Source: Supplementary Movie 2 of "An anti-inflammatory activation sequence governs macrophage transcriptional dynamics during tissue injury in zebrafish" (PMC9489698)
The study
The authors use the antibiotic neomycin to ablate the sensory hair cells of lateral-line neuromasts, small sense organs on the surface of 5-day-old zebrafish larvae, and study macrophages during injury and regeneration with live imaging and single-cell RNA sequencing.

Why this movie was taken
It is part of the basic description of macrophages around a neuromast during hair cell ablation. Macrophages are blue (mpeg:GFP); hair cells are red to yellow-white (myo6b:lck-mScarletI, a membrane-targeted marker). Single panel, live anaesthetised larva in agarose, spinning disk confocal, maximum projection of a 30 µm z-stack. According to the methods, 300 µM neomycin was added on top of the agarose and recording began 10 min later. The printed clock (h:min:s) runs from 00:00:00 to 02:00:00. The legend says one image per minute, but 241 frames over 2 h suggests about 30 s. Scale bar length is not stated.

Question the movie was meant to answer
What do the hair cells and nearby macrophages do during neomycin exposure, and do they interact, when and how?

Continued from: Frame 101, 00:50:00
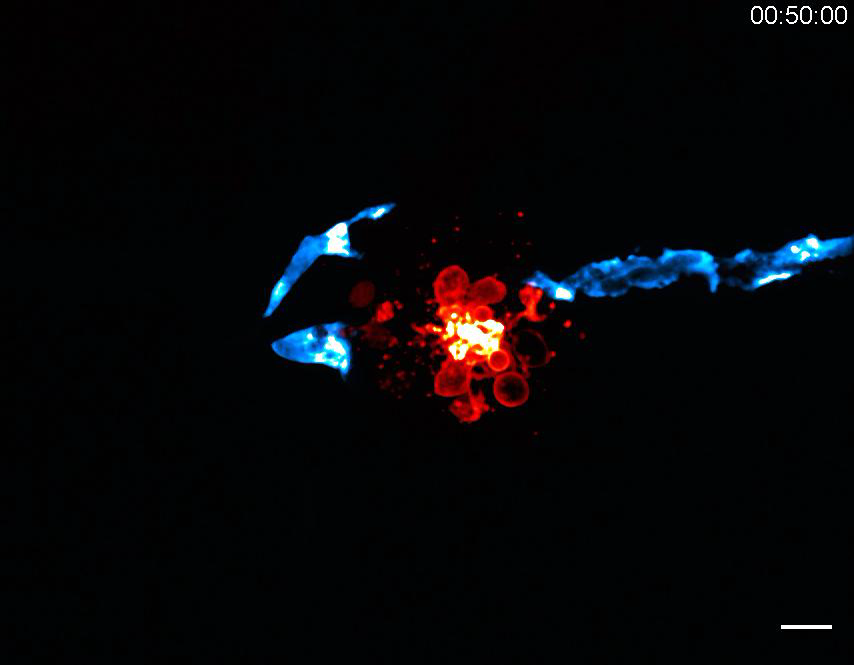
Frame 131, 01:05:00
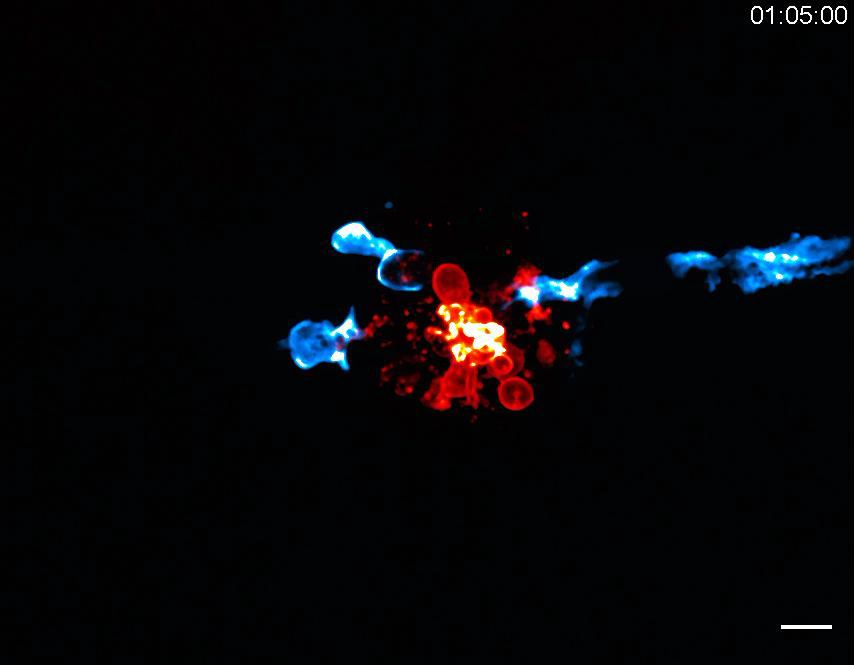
The macrophages are now taking up hair cell remains in GFP-rimmed compartments, which are probably phagosomes. The nearest one closes around a pocket holding dim hair cell marker between 52:30 and 55:00, so I dismissed phagosome formation too strongly. The pocket becomes a sharp, nearly marker-free vacuole by 57:30, then is indistinct by 01:02:30. Digestion may have dispersed the marker and shrunk the phagosome, although a fluid-filled vacuole is possible. Its front overlaps more debris from 57:30 and is forked around fragments by 01:05.

The upper companion repeatedly spreads two arms, then compacts. By 01:05 it curls a thin rim around a roughly hair-cell-sized space containing marker specks; the side facing the rosette may still be open.

The far-side macrophage overlaps debris at 55:00, then draws back by 58:30, leaving a GFP-dense piece on the debris, with a thin strand running from the macrophage toward it at 59:00. The nearby upper hair cell stretches toward that piece, comes away from the rosette to lie against it by 59:30, and collapses by 01:00. The retreating macrophage may have pulled it loose, though rupture of a dying cell could look similar, and no uptake is visible. The macrophage is back on the debris by 01:05.

A dim swollen hair cell collapses by 55:00 without macrophage contact, so neomycin still probably drives most of the killing. The apical membrane cluster and several bodies persist.

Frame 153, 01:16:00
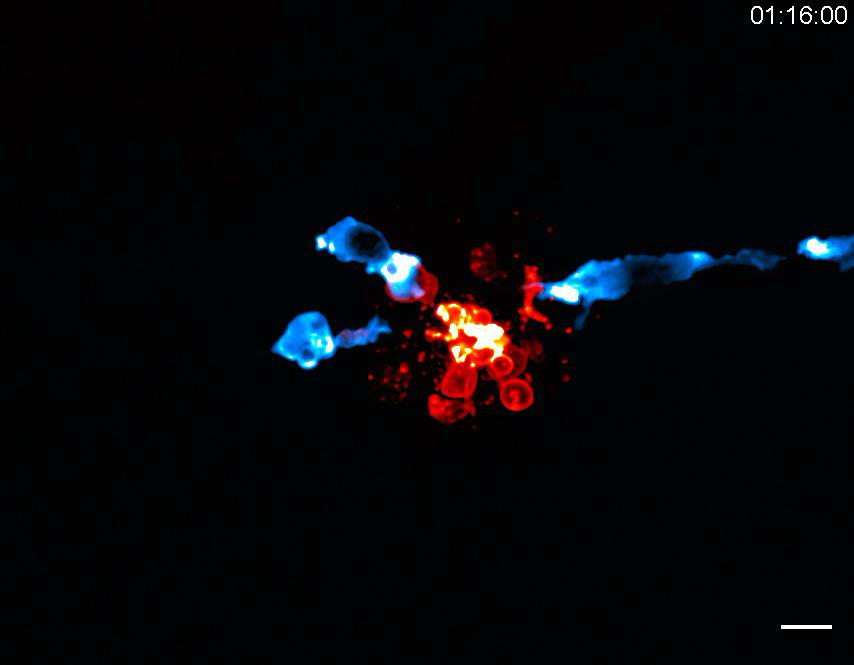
The upper companion macrophage completes one meal and starts another, the clearest phagocytic sequence so far. Its thin rim closes around the speckled space by 01:07. The hair cell marker inside then fades within about five minutes, leaving a nearly marker-free vacuole by 01:12:30, while loose debris nearby keeps its signal, so bleaching is not the cause. Digestion and dispersal of the membrane are likelier than acid quenching alone, since mScarlet stays fluorescent in worm lysosomes (PMC10085801). The macrophage next touches a swollen but still membrane-bound hair cell. By 01:14 a GFP-dense cup grips this cell, which is drawn into a wedge still joined to the rosette. By 01:16 the hair cell has come away and its outer half lies under the cup, while a dark vacuole, probably the earlier phagosome, sits deeper in the body. Actin-driven cup growth and contraction probably pulled it free; engulfment is incomplete.

The nearest macrophage keeps marker specks in a slender arm, probably ingested fragments. The far-side macrophage sends a thin process around the rosette by 01:12:30 and pushes a faint sheet past its debris at 01:13, then withdraws both. Its gap with the follower closes and another opens farther back, so that cell boundary is less certain than I claimed.

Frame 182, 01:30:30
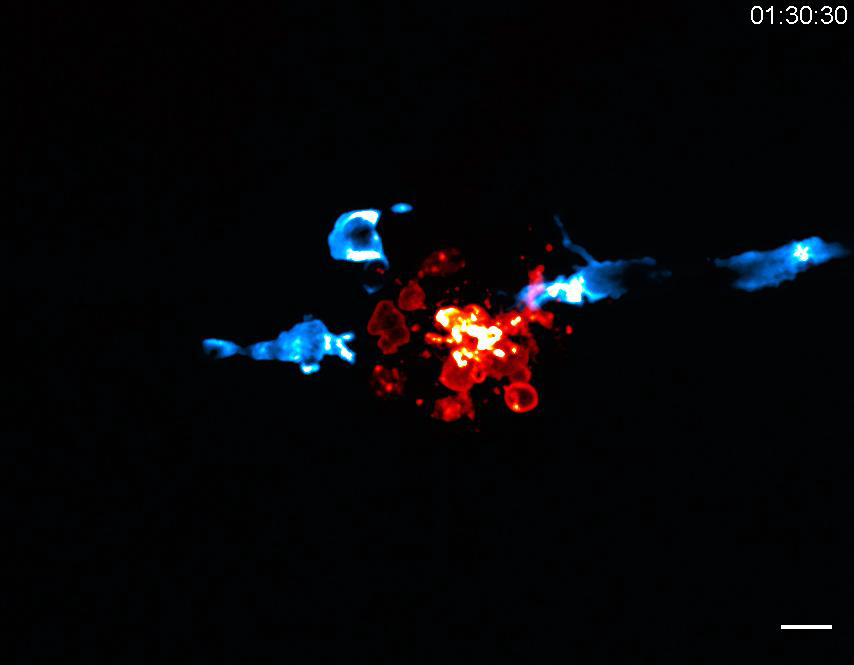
The upper companion macrophage lets go of the hair cell it had gripped, so the second meal fails, and the released cell splits by blebbing. The cup has shrunk to a tip at 01:17:30, when a small bleb buds from the hair cell's flank. Within two minutes the bleb outgrows its parent by more than half in projected area as the parent shrinks to less than half its size, and the two separate by about 01:20. This matched gain and loss suggests contents squeezed through a narrow neck by pressure, perhaps after the macrophage's pull weakened the membrane.

The nearest macrophage's speck-bearing arm touches the new, larger body at about 01:19-01:20, and the body's edge is drawn to a point there, but it lets go. The arm retracts by 01:21, its specks are no longer evident, and several small GFP-poor compartments, possibly phagosomes, appear in its body. The larger body then folds into lobes and the smaller one wrinkles, as dying cells losing volume and membrane support might. By 01:30:30 the macrophage's forked front approaches the lobed remnant again.

The companion keeps its marker-free vacuole, sends a long arm along the upper side, then loses most of it by 01:30:30, when a thin GFP rim surrounds a marker speck below its body, possibly a new cup. The far-side macrophage stays engaged with its debris, with persistent marker-GFP overlap at its tip, so partial uptake there is plausible. The apical cluster and some hair cell bodies persist.

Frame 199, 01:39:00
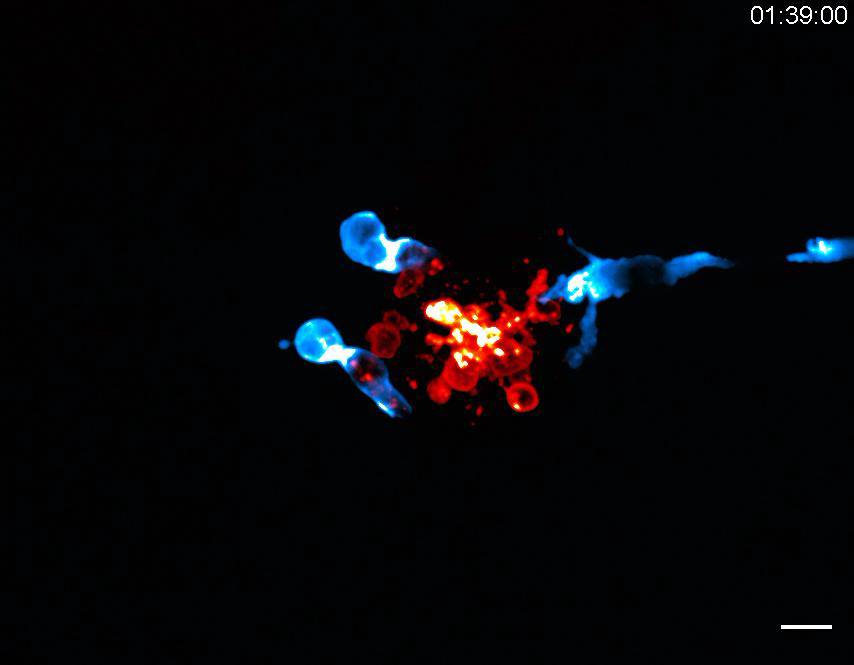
Two macrophages now engulf hair cell debris almost in parallel, the most convincing uptake so far. The nearest one sends out thin processes, and by 01:36 a faint GFP rim encloses specks from the already fragmented hair cell below the lobed remnant. By 01:37:30 this has become an elongated, speck-filled sac joined by a GFP-dense neck to a rounded body, as the rear tail is drawn in. The companion closes its small cup by 01:33:30, forming a new compartment, then pushes a thin rim around another granular hair cell and also forms a neck and sac, which is smaller by 01:39 with some debris still outside. Actin probably drives the cups. The shared dumbbell shape may mean that both cells squeeze through narrow gaps between surrounding cells or in the basement membrane, or that cargo displaces cytoplasm into the neck.

The lobed remnant stretches at 01:35, then recoils and stays outside. The far-side macrophage grows a new arm along the rosette, but its tip largely loses marker overlap while its debris remains, weakening my partial-uptake reading.

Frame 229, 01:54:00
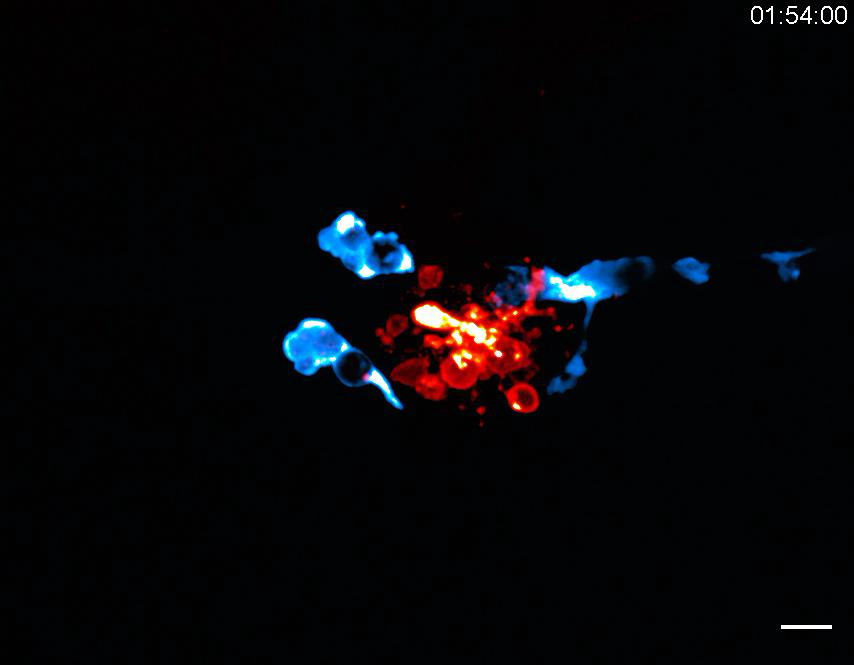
The two feeding macrophages finish their meals and appear to process them, with cargo now clearly inside. The companion seals its sac around the granular debris by 01:41:30. The specks stay enclosed as its neck broadens, then fade, leaving a nearly marker-free vacuole by 01:51:30. Digestion and dispersal of the membrane probably explain the loss, perhaps helped by acidification, and by 01:54 small round compartments scallop the vacuole, perhaps phagosome fission or fusion.

The nearest macrophage draws its sac into its body, becoming a single speck-filled sphere by 01:46:30. A faint loop then extends back toward the rosette and closes around a loose marker speck by about 01:48:30, a small further meal. This becomes a second compartment beyond a new neck, with the speck at its edge by 01:54. The returning neck fits repeated passage through a tissue gap, though a gap is not visible.

The lobed remnant blebs in turn: it buds a round body by 01:41:30, most of its volume passes into that body by 01:43:30, and the body drifts uneaten to the lower hair cells. The far-side macrophage's side arm reaches the swollen lower hair cell around 01:44-01:46:30, then thins. Its front pushes a faint, pocketed sheet past the debris, with marker overlap at 01:51:30 but no clear uptake. Some membrane-bound hair cells persist.

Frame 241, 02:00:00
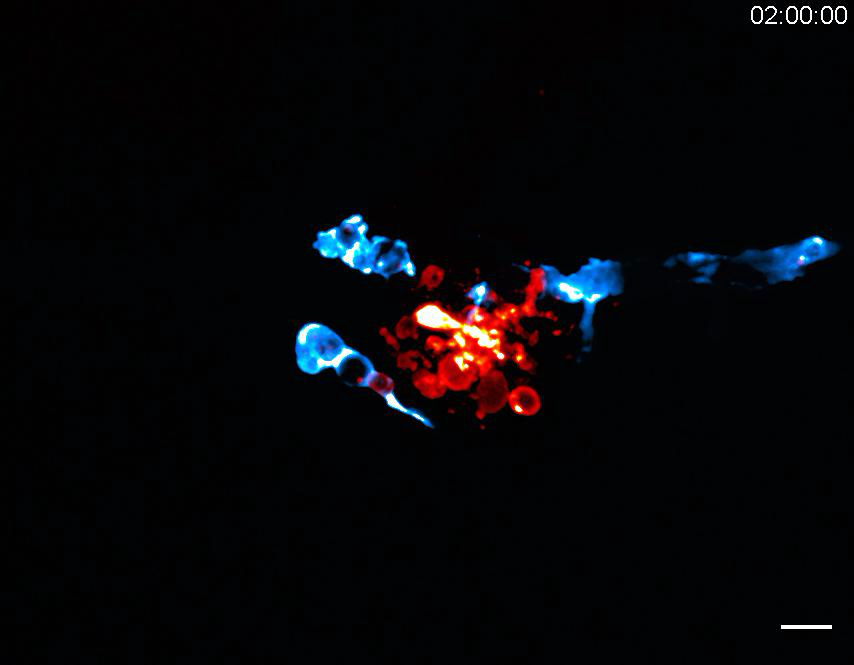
The nearest macrophage takes up another piece of a dying hair cell, abruptly. A wedge-shaped hair cell body, probably the one budded from the lobed remnant, points toward its arm at 01:56 and narrows to a tip that reaches the arm at 01:56:30. By 01:57 the wedge is gone and a compact, marker-filled sphere sits within the arm. It stays there to 02:00, between the marker-free vacuole and a lengthening tail, as fresh cargo behind an older, probably digested meal. Scraps left outside suggest partial uptake. The companion makes no new contact while its vacuole gives way to several small compartments, consistent with phagosome processing.

The far-side macrophage repeatedly spreads and collapses lacy processes, then draws back slightly by 02:00. Its debris, now without GFP overlap, stays behind, so its contact was mostly probing; a GFP-positive scrap remains over the rosette.

A dim hair cell sphere balloons beside the rosette in the last minute without visible macrophage contact. Overall, neomycin probably kills while macrophages clear selectively and incompletely; several hair cells still persist.

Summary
Lateral-line hair cells are enclosed by support cells, while macrophages patrol nearby. Neomycin, known to enter mainly through mechanotransduction channels, kills hair cells, and macrophages clear some of the remains. Until about 25 min, hair cell bodies stayed whole while macrophages extended, retracted and changed direction without contact. Their apical side changed earlier: from about 17 min a strand pulled out of the apical cluster, and by 22-24 min the kinocilia's ends had swollen and a membrane ring bulged. One hair cell fragmented by 00:26, and the far-side macrophage met its debris at about 00:27. Others blebbed, ballooned or crumbled at different times, several without visible macrophage contact.

Two macrophages converged from the opposite side by 00:34. Early grips mostly failed: a hair cell seized at 00:44–00:45:30 was largely lost by 00:50, and another, released by about 01:18, split by blebbing. Engulfment was clearer at 01:05–01:12:30 and 01:36–01:51:30, when GFP-rimmed compartments closed around debris and, most clearly in the companion, lost marker. A loose speck was taken in by about 01:48:30 and a larger piece by 01:57. At 02:00, debris, several membrane-bound bodies and part of the apical cluster remained; marker alone cannot show whether those bodies are alive.

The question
The movie answers this partly. Timing and interaction are clear: apical damage is visible by about 00:20–00:24, the first cell body breaks by 00:26 before visible macrophage contact, and macrophages meet debris from about 00:27. They probe, grip and pull hair cells, then engulf pieces, best shown at 01:05–01:12:30, 01:36–01:41:30 and 01:57–02:00. Clearance is selective and incomplete. This fits other work, in which local macrophages contacted hair cells and ingested their debris more often after 20 min in neomycin (PMC7820375).

Cause is less clear. Death without contact favours neomycin as the killer, but macrophages could hasten some deaths: one hair cell stretched toward a retreating macrophage's GFP-positive remnant and collapsed at 00:59–01:00. Convergence after 00:26 fits dying-cell signals, yet the far-side cell's first advance, by 00:15, preceded clear damage. This movie has no untreated control. In the study's wider-field movie, the central untreated neuromast loses its overlying macrophage within about 16 min and stays clear, while macrophage overlap with the central treated one roughly doubles by an hour. That favours recruitment, but it is one pair, and the treated neuromast began with more macrophages. Projections leave some contacts uncertain.

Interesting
The feeding macrophages become dumbbell-shaped, with a body, neck and cargo sac (01:37:30, again from 01:49). They may squeeze through gaps in the basement membrane or between cells; elsewhere along the lateral line, macrophages can squeeze between interneuromast cells and Schwann cells (PMC9285731). I have moderate confidence in the shape, low in the cause. Labelled laminin and support cell membranes, viewed in z-resolved stacks, would test this.

Enclosed hair cell marker fades within roughly 5–10 min, leaving dark vacuoles that later shrink or give way to smaller compartments. In the clearest case nearby free debris keeps its signal, so bleaching is not the reason. Acid alone may not be either, because mScarlet stays fluorescent in worm lysosomes (PMC10085801); rapid breakdown, or dispersal of the membrane into small vesicles, is possible. I am fairly confident of the fading, less of its cause. A more acid- and protease-resistant marker, lysosomal dyes and bafilomycin would help.

A released hair cell passes most of its volume into a single bleb within two minutes (01:17:30–01:20), and that body later buds again. Blebbing may turn a cell too large to hold into pieces small enough to eat, since one such body is probably the piece taken at 01:57. I am confident of the budding, not of its role. Counting uptake against fragment size would test it.

The far-side macrophage arrives first but shows no clear meal in about 90 min, and leaves GFP-positive pieces behind. It might differ in state, face a barrier, or meet debris with weak "eat-me" signals. Confidence is low from one cell. Phosphatidylserine sensors, macrophage-state reporters and tracking across many larvae could distinguish these.

